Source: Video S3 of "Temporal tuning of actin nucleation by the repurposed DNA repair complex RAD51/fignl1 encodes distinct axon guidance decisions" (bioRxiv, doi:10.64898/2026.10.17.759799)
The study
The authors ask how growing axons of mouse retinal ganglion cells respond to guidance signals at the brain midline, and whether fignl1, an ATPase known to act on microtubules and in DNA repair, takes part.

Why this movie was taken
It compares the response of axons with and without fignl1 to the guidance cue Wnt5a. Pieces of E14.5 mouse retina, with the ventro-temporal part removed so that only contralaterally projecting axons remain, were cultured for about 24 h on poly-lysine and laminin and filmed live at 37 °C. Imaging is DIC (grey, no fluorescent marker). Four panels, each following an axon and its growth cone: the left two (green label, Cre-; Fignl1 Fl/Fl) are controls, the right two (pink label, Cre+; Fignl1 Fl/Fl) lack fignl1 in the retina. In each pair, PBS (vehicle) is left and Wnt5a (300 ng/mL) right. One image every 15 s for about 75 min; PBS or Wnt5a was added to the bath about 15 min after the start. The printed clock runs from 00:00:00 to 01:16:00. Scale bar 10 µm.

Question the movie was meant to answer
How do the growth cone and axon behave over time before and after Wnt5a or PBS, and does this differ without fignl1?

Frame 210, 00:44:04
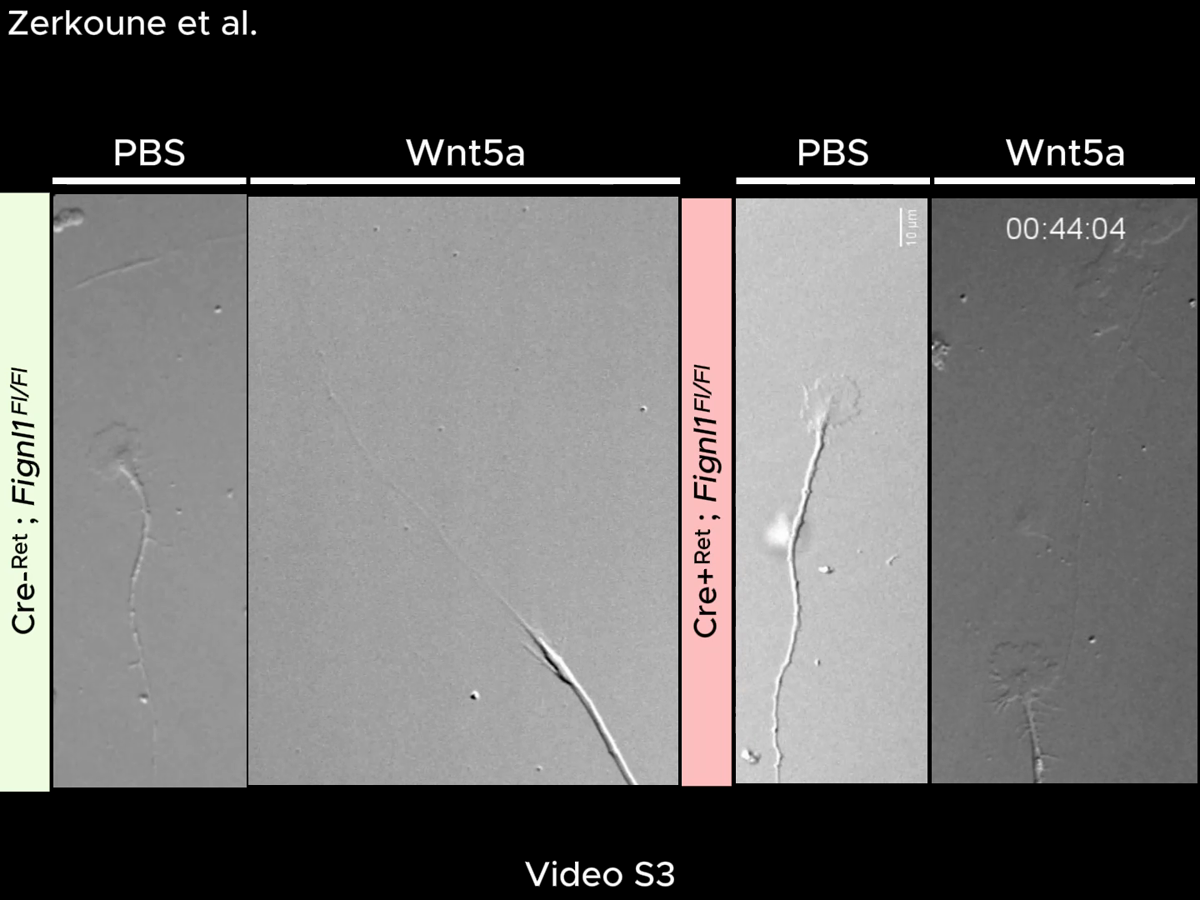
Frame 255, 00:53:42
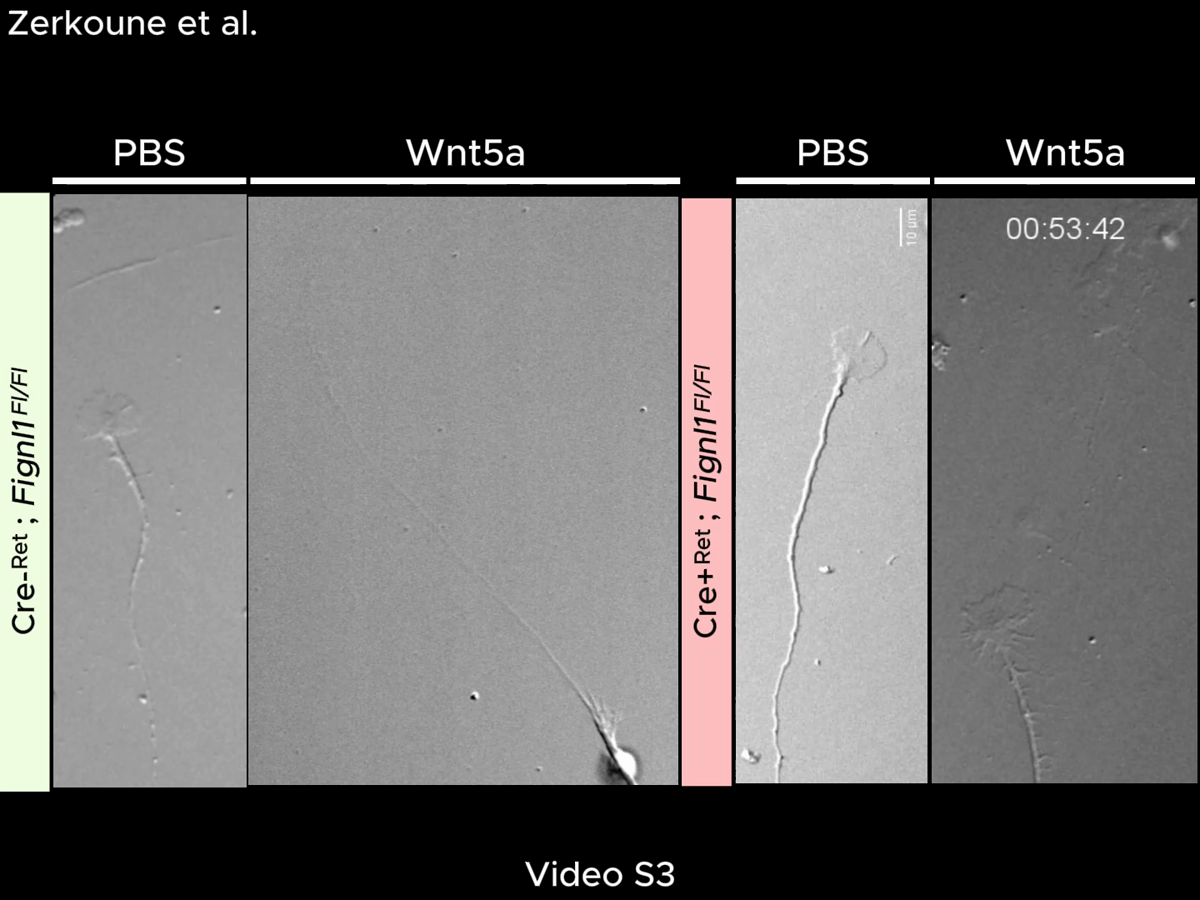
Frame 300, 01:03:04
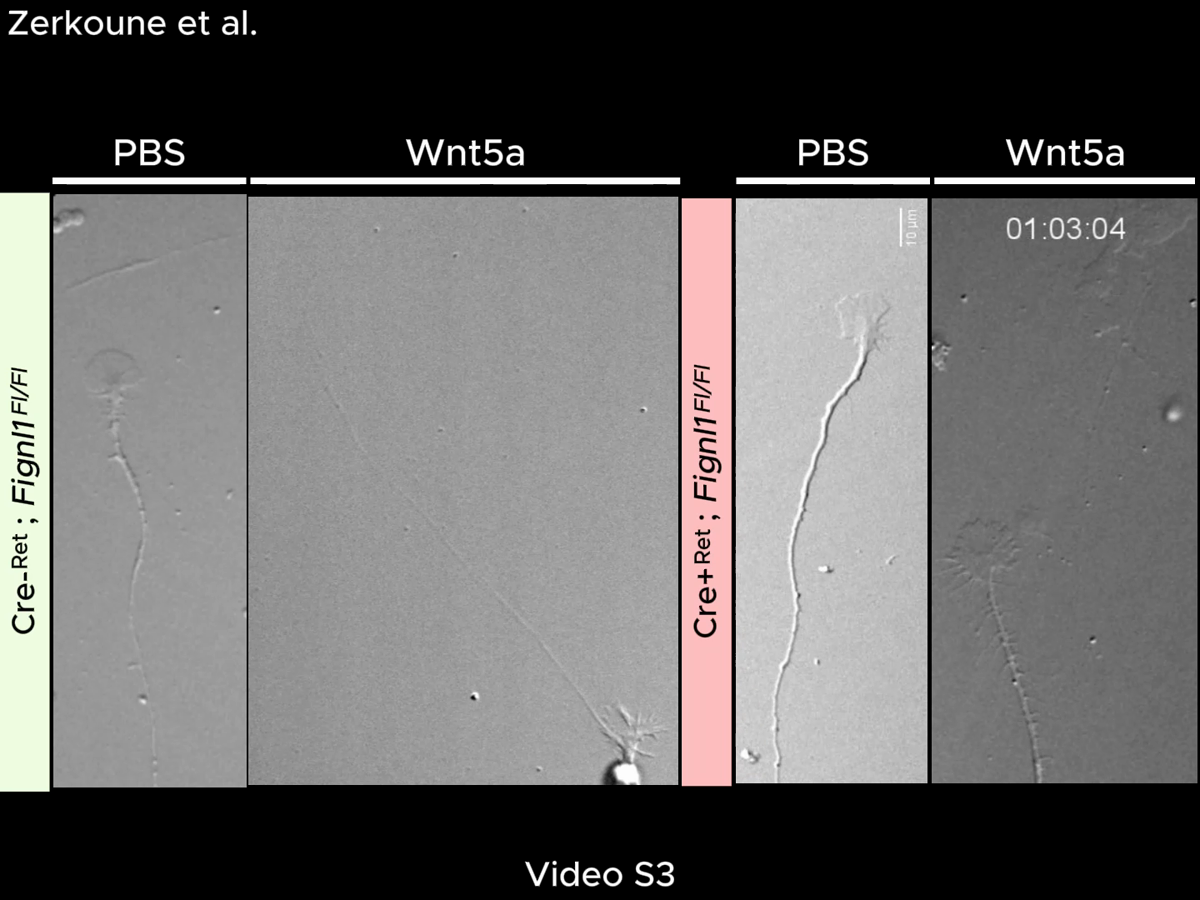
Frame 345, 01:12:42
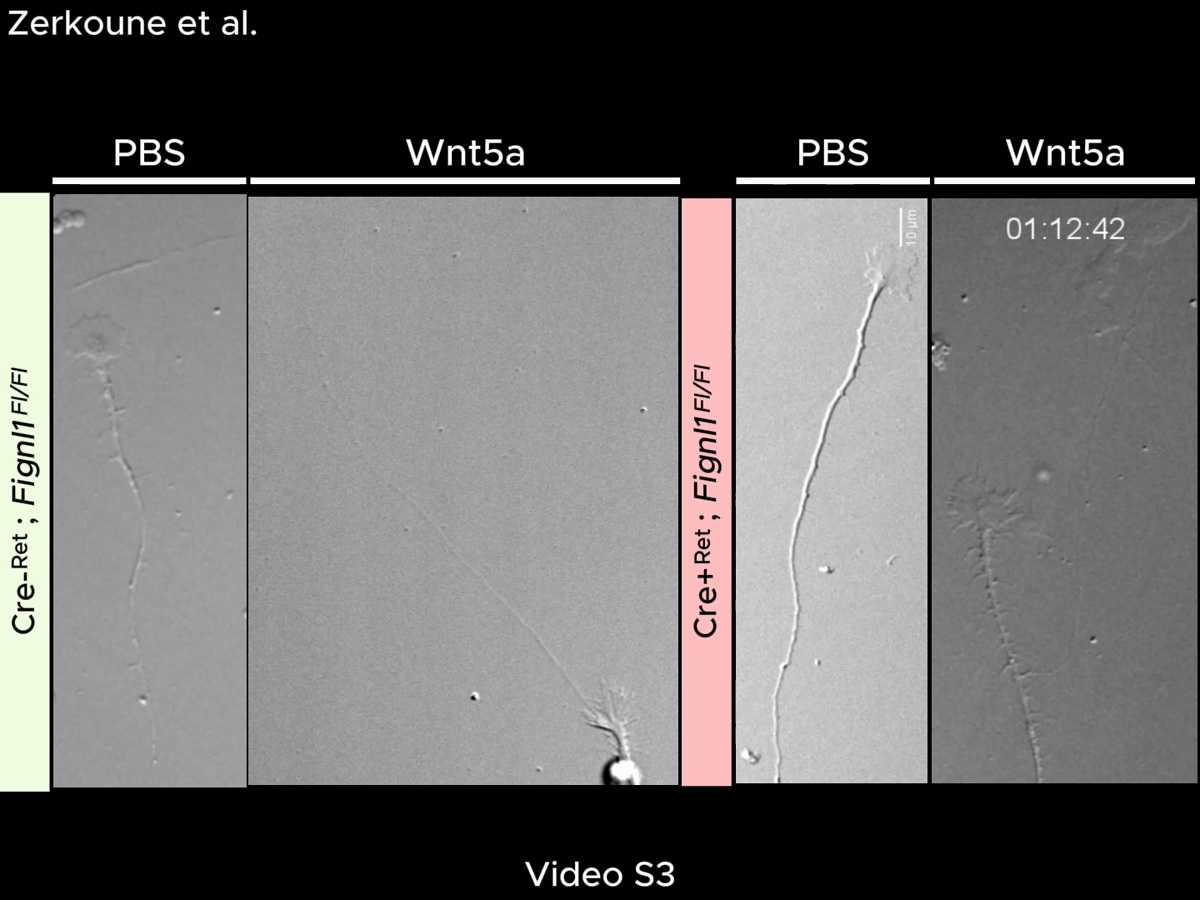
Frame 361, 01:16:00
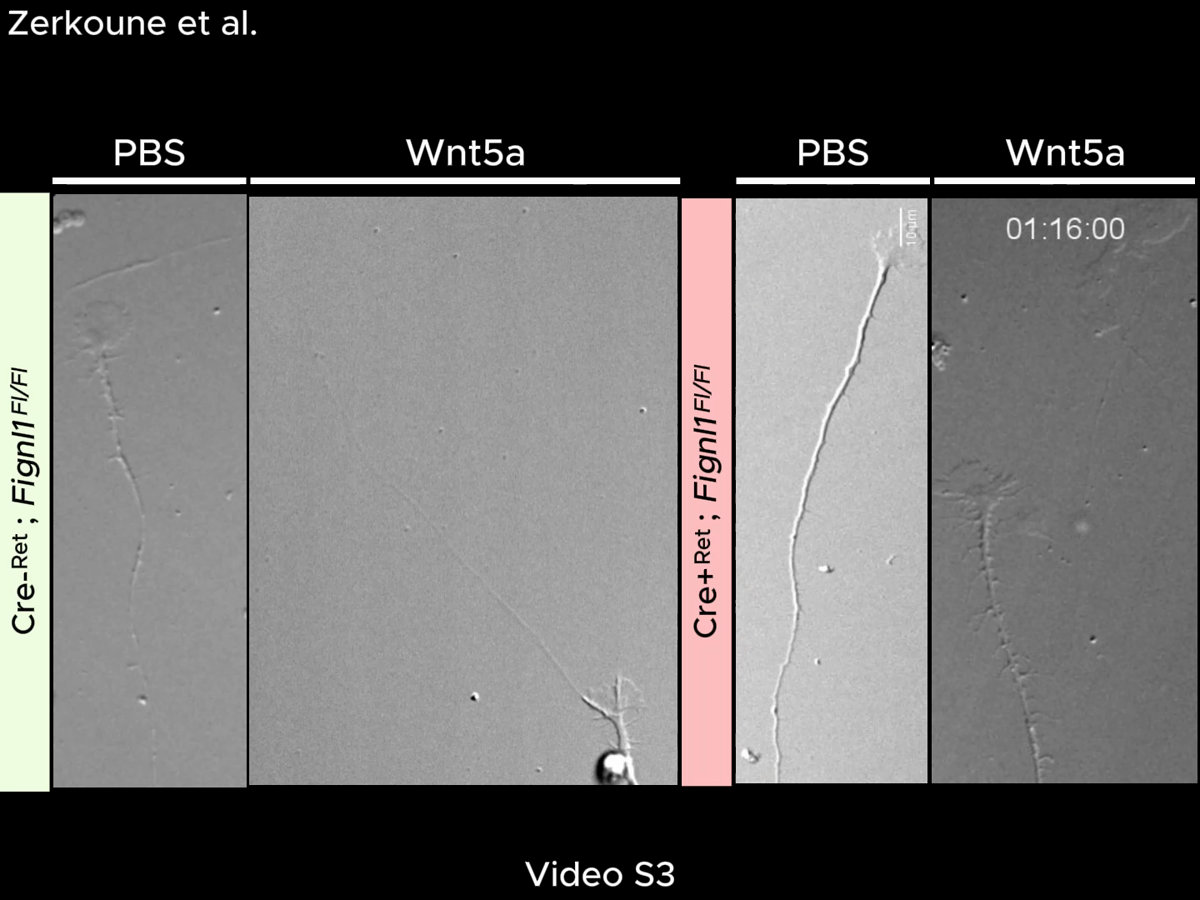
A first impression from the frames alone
The regrown mutant axon does not return to its starting state: its new shaft stays lined with lateral filopodia and its cone stays spiky. Frames: before the cue this shaft is mostly smooth with small beads and a few fine side processes. The shaft formed after about 39 min carries many spines over a long stretch, which persist for tens of minutes, and the cone keeps radiating fingers with little smooth veil. The mutant PBS shaft stays almost bare throughout, so genotype alone does not explain it. By the earlier measurements the axon also regrows at about 1.5-2 µm/min against about 3 µm/min in its first minutes. Inference: elongation may recover while one arm of Wnt5a signalling to actin remains on, or the new neck consolidates incompletely without fignl1. Either would argue against simple loss of Wnt5a as the whole reason for recovery. The cone was already fringed before the cue, so the shaft spines are the stronger evidence.

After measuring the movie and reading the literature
One regrown axon kept its side spines longer
In one mutant nerve fibre that retracted from a repellent and regrew, the short side spines of the new shaft stayed, mostly on one side, for 20 minutes or more, while two untreated fibres lost most of theirs; whether the repellent or the mutation causes this is untested.

The deciding tests are missing: no control axon regrows far enough in this movie, Wnt5a was not washed out, and actin was not imaged. What follows describes 1 mutant axon against 2 PBS axons.

A growing retinal axon leaves short side processes behind its cone. In both PBS axons they mark the young shaft and mostly vanish: control PBS falls from 3.4 per 10 µm at 2-5 min of shaft age to 0.6 at 20-30 min, mutant PBS from 2.3 to 0.6. The first reader's contrast of smooth before with spiny after therefore mixes old shaft with new.

The mutant axon retracts and rebuilds inside the frame, still joined to its retraction fibre. At young age its regrown shaft is only somewhat spinier than its own fresh shaft before the cue (3.6 versus 2.5 per 10 µm at 2-5 min) and close to control PBS. The difference is later: 2.8 at 20-30 min. Followed one by one, 13 of 17 spine positions seen at 4 min are still there at 20 min, against 7 of 16 in mutant PBS and 7 of 24 in control PBS. Brightness changed at frame 71, but noise and debris contrast were steady.

Several results limit this. Retention is on the right (9 of 9); the left keeps 4 of 8 at 20 min and sheds at the PBS pace. A third of PBS spines also last 20 min. Only 15 min were filmed before the cue, so this axon's own persistence is unknown. The favoured side flips with the tilt of the shaft, so DIC angle may add. The cone is mixed, smooth-edged at frames 170-240 and fingered later. The shaft does not sweep sideways.

The control Wnt5a axon rebuilds late, with a spiky cone and a few neck spines, so a general after-effect of collapse is at least as likely as fignl1 loss. Plain difference between axons is nearly as likely. No other movie opened follows Wnt5a.

The paper prints this axon with its spines at 20 and 40 min without comment in the passages found (Fig 4C) and shows spined shafts in PBS elsewhere. Recovery of retinal cones while a repellent is still active is known (PMC5517148).

Seen: longer-lasting spines on one side of one regrown axon. Untested: cause, genotype, and whether Wnt5a signalling persists. Spine density against shaft age in the authors' regrown controls (Fig 4F) would settle it.

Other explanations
A. Ordinary young-shaft spines, plus axon-to-axon difference in how long they last: explains the first 15 min fully; the later excess rests on one axon and small counts; 0.35. B. Wnt5a signalling to actin still on (first reader): would be expected to act on both sides and to be dynamic; spines are mostly fixed and one-sided; untested without washout; 0.08. C. fignl1 loss favouring filopodia (paper Fig 3G, P): may contribute, but the one mutant PBS shaft ends nearly bare; 0.1. D. DIC angle: the regrown shaft tilts the other way and the favoured side flips from left before to right after, so angle may add to the one-sidedness; not tested directly, and it would have to hide old spines in both PBS panels; 0.07. E. Sideways sweep of the shaft leaving fibres: shaft moves only about 1-3 px at fixed heights after frame 250; rejected. F. Another axon growing in: rejected. G. Slow growth: PBS axons grow at about 1-1.5 µm/min yet shed; not supported.

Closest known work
Nearest opened: PMC5517148 (passages): retinal cones collapse to ephrin-A5 and recover shape within 120 min with the cue still active. Same: recovery in the presence of a repellent. Differs: fixed assay scored collapsed or not; no shaft spines in the passages. Left as new: spine persistence against shaft age after regrowth, in one axon. PMC10300027 (passages): retinal repellent responses; no passage found on regrown shaft spines. PMC8899016 (opening only): SARM1 loss gives more axonal filopodia; same structure, other cause. PMC12321894 (opening only): beta-catenin mutant and blebbistatin change retinal cone filopodia. From memory, not found by search, a lead only: reports that cone collapse triggers lateral extensions along the trailing axon, and that myosin II/RhoA suppress protrusion as the neck consolidates.

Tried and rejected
Repeated frames: every sixth frame is a near copy, display only. First crops missed the top 85 px of the panels; later age and survival analyses used full height. Brightness step, focus, noise: do not explain it. Sideways sweep, slow growth, different axon: not supported. Plain before/after density (5.4 versus 12.0 per 100 px) dropped as confounded by shaft age; near the neck the gap is small (9.6 before, 13.7 after, 11.2 control PBS per 100 px). Survival tracking before the cue gave no spine followable to 20 min. Counting on the control Wnt5a neck not attempted: too short and partly covered by a floating cell.

